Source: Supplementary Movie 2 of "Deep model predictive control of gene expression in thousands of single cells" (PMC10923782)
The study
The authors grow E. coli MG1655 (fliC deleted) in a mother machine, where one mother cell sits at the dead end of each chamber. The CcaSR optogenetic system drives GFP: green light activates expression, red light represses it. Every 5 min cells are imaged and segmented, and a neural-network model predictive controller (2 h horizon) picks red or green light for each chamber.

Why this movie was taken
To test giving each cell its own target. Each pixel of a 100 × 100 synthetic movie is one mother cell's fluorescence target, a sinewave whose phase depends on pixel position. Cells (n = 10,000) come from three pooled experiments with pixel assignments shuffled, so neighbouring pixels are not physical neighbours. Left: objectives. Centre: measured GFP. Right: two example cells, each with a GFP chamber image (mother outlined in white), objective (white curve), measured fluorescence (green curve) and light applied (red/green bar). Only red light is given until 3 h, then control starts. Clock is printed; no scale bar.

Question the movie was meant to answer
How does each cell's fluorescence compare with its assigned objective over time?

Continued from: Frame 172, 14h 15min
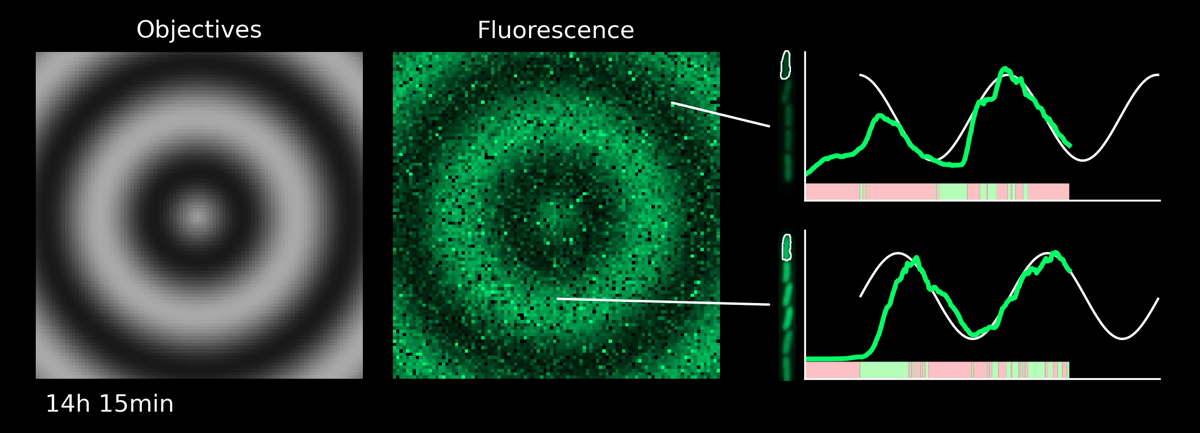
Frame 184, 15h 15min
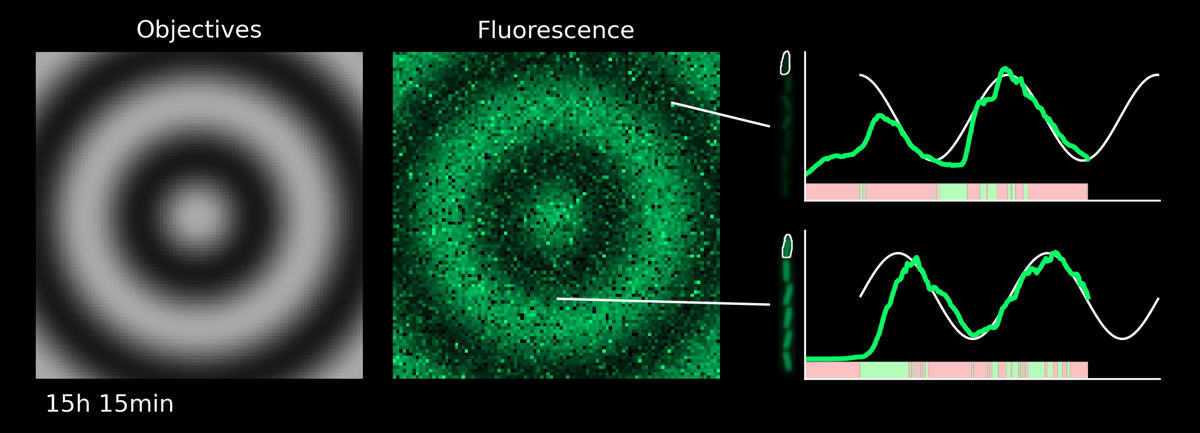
The innermost cells now build GFP strongly while the band around them sheds it, so the central spot becomes brighter and wider and the dark ring moves outward. The very centre has nearly reached its target's peak, while the spot's blurred, grainy edge still trails, as expected when cells respond to light with different delays.

The upper mother, on continuous red light, loses about two-fifths of her GFP and meets her target near its trough. Her outline shortens by 14h35 and again by 15h10, so she is still growing and diluting, at about 1.0 per hour. The decline is gentler than growth alone predicts, probably because leak matters more as GFP runs low. She has no clear green light yet although her target has turned upward, so another lag is possible.

The lower mother stalls at roughly 14h25–14h45, then falls faster, ending slightly above target after losing over a quarter overall. Divisions by 14h45 and 15h10 show rapid growth; leftover synthesis from earlier green pulses probably caused the stall.

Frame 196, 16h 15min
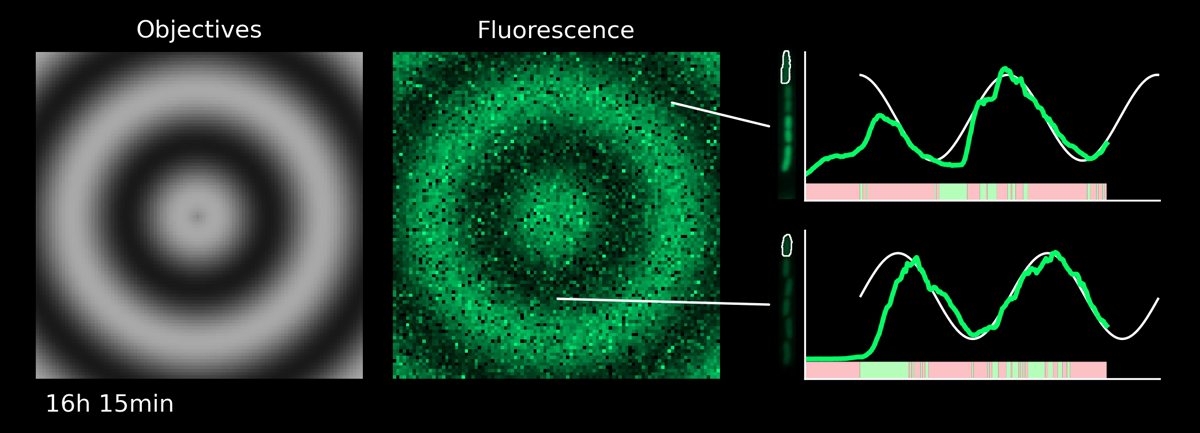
The upper mother restarts GFP synthesis with a much shorter delay than in her previous cycle. Brief green pulses begin around 15h10–15h15, her GFP turns upward from about 15h45, and by 16h15 it lies on her rising target, despite a division by 15h50. Her chamber-mates brighten strongly, confirming induction in that lineage. The delay of more than an hour before 8h35 was therefore a temporary state, not a fixed defect; noisy transcription or a more fully repressed pathway could have caused it. The controller probably also timed these pulses well.

The lower mother loses about half of her GFP under red light and stays slightly above her falling target. She divides by 15h40 and again by 16h10, so rapid growth drives the loss while leftover synthesis or leak cushions it. Her chamber-mates fade too.

Across the population, mothers around the centre keep accumulating GFP and the bright core widens. The innermost cells have peaked and slipped just below their neighbours, close to a target that turned down about half an hour ago, but the dip is still too shallow to show as a dark centre.

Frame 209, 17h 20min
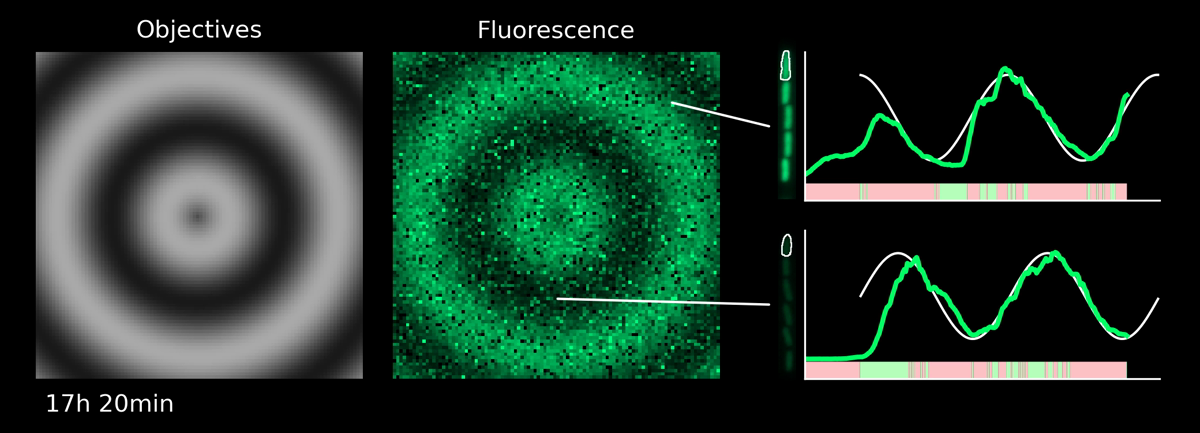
The upper mother now turns stored induction into a surge of GFP. She divides by 16h25 and climbs slowly until about 16h50, slipping slightly below target, then rises steeply to overshoot by 17h20, although the last half hour of light is red. mRNA and maturing GFP from earlier green pulses probably drive the surge. She goes about 50 min without dividing and nearly doubles her usual birth-to-division length range, yet she elongates as fast as in her previous cycle, so delayed division rather than weaker dilution accompanies the surge. Cells farther down her chamber brighten before she does, again suggesting she lags her relatives; the good pulse timing I credited earlier was only partly right.

The lower mother, on continuous red, loses over a quarter of her GFP and nearly meets her target's trough. Divisions by 16h40 and 17h15 show rapid growth, so leak probably softens the decline.

Across the population, corner cells dim and the bright core widens. The innermost cells have lost about a fifth of their GFP since 16h15 and show a faint dim centre, somewhat above their falling target. About one in eight cells whose target is now low stays bright, roughly twice as many as at 9h; arrested growth or persistent expression could explain them.

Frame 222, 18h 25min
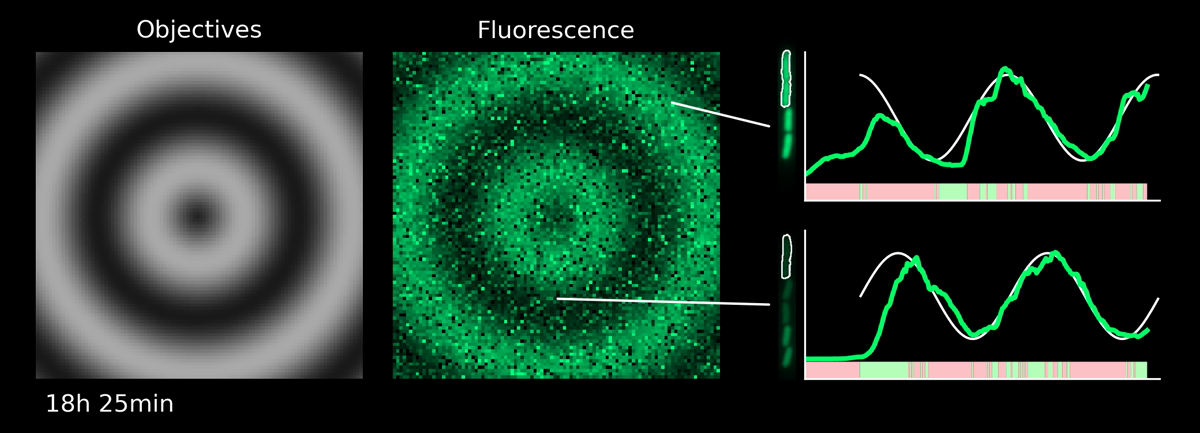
The mothers swap problems: the upper one's synthesis stops outrunning growth, while the lower one begins to leave repression. After her surge, the upper mother's GFP levels off by 17h40 and dips slightly around 18h05 as she elongates and divides between 17h50 and 18h05. The pause probably means mRNA from the earlier green pulses was running down, so dilution caught up. GFP then rises again, ending just below target near its peak, so the overshoot was brief. Her chamber-mates brighten strongly at about 18h15, suggesting synthesis persists in the lineage.

The lower mother divides by 17h50 and stays near her trough until about 18h15, then edges upward, trailing a target that turned up about an hour earlier. Her chamber-mates brighten too, supporting induction rather than slower growth alone, although she has elongated without another visible division.

Across the population, the faint centre becomes a clear, grainy dark core as the innermost cells dilute GFP, still shallower than their target. The surrounding bright ring expands as cells farther out accumulate GFP.

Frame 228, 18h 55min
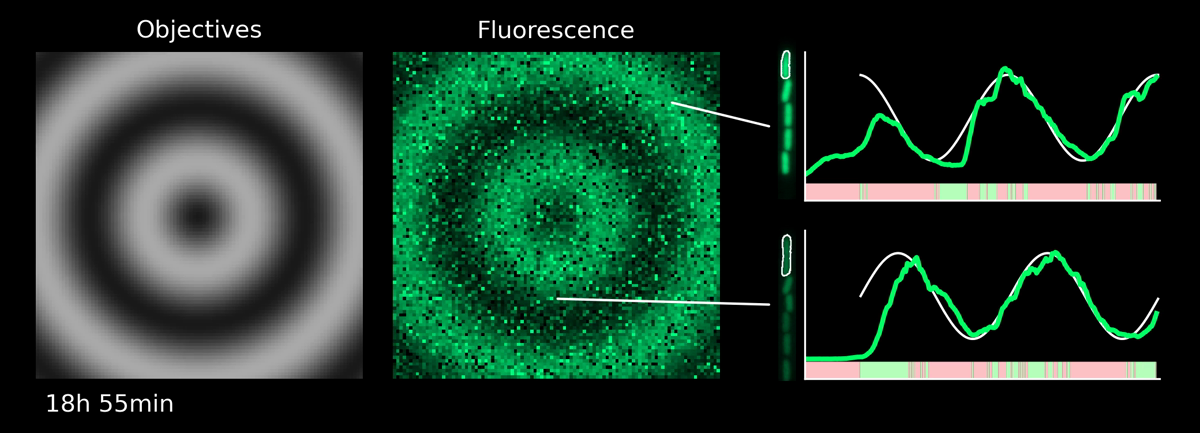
Both mothers now make GFP faster than growth removes it, so each finishes the run on a climb. The upper mother recovers from her dip to reach her target at its peak, although her outline shortens by 18h30 and again by 18h50. The second division comes after only 20 min because she was unusually long before the first; she elongates at about 1.0 per hour throughout, so dilution has not sped up. Synthesis outpaces it under mostly red light, probably carried by mRNA and maturing GFP from her last green pulses.

The lower mother gains at least half more GFP under sustained green light, and her climb steepens as induction takes hold, but she still trails her rising target. She divides by 18h35, 50 min after her previous division rather than the usual 30–35, yet she elongated at her normal rate, so renewed synthesis, not weaker dilution, explains her upturn.

Across the population, the innermost cells keep diluting GFP, leaving a wider core still grainier and shallower than its objective. More cells now stay bright against a low target than in earlier cycles. Overall, each cell's own light reproduces the assigned phases well; induction lag, dilution-limited decline and cell-to-cell noise set the remaining error.

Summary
Each mother cell carries CcaSR. From other work, green light drives CcaS to phosphorylate CcaR, which activates the GFP promoter, and red light reverses this [PMC6629627]. Synthesis raises GFP, while growth dilutes it. Under red light until 3h, the cells held mostly low but unequal GFP that crept upward. Individual control then began. GFP responses started after roughly 15–20 min, and rings were clear by 4h. The rings moved outward as cells with different targets brightened and dimmed in phase order; neither cells nor signals travelled.

The upper example mother stopped rising just after 4h, fell to her trough near 7h, restarted late at about 8h35, overshot near 11h, declined until about 15h15 and climbed again. The lower mother rose from near the floor to peak around 6h05, fell until about 9h15, peaked again near 13h40 and was rising at 18h55. Both kept growing and dividing every 20–50 min, so mRNA and GFP carry-over, probably with leak, shaped their delays and gentle declines.

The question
Measured GFP follows the assigned phases in most cells. The rings match the objectives at 6h05, 10h10, 15h15 and 18h55, and 40 min gives the uncontrolled baseline. Because each pixel is one cell on the same brightness scale as its objective, tracking can be read cell by cell. After 6h the typical cell trails its target by about 17 min (middle half of cells 7–30 min), its correlation with the target is about 0.86, and about 6% of cells barely follow. Typical error is about an eighth of the target's range, and troughs are filled in more than peaks are cut. The two example mothers track better than most cells; their main errors come at start-up and restart: the lower mother's first peak was about an hour late and her second about half an hour, and the upper mother fell well behind at 8h05–8h35. Tracking slips late in the run: cells staying bright while their target is low rise from about 3% at 5h to about 15% at 18h55. In another experiment of the same study, non-growing cells accumulate with time, which could explain this, but growth of these cells is not shown.

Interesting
First, GFP falls less than growth predicts. The upper mother elongated at about 1.1 per hour between 11h10 and 12h10, enough to remove two-thirds, yet lost about a fifth under pulsed light; under long red both mothers lose at most about half per hour, and the population's steepest fall is about 44% per hour. In bulk *E. coli* cultures CcaSR output halves about 62 min after a switch to red [PMC6629627], a similar pace. I am confident of the mismatch, as it is measured above the floor of a GFP-poor cell, and less of its cause: leftover mRNA, maturing GFP or leak. Single-cell growth rates with a *ccaR* deletion would separate these.

Second, the same mother's induction lag shortened from over an hour (7h15–8h35) to about half an hour (15h10–15h45), and nearby cells seemed to share the longer delay. This could reflect a temporary, inherited low CcaS/CcaR state, but different light programmes confound it, so confidence is low to moderate. Repeating identical green steps with tagged CcaR and lineage tracking would test it.

Third, GFP rose during the first 3h of red light: cells with detectable signal went from about 13% to 61%, with the rise slowing. Adaptation, leak or CcaS activation by imaging light could explain it. Varying imaging exposure and pre-growth time, with a *ccaS* deletion, would distinguish them.

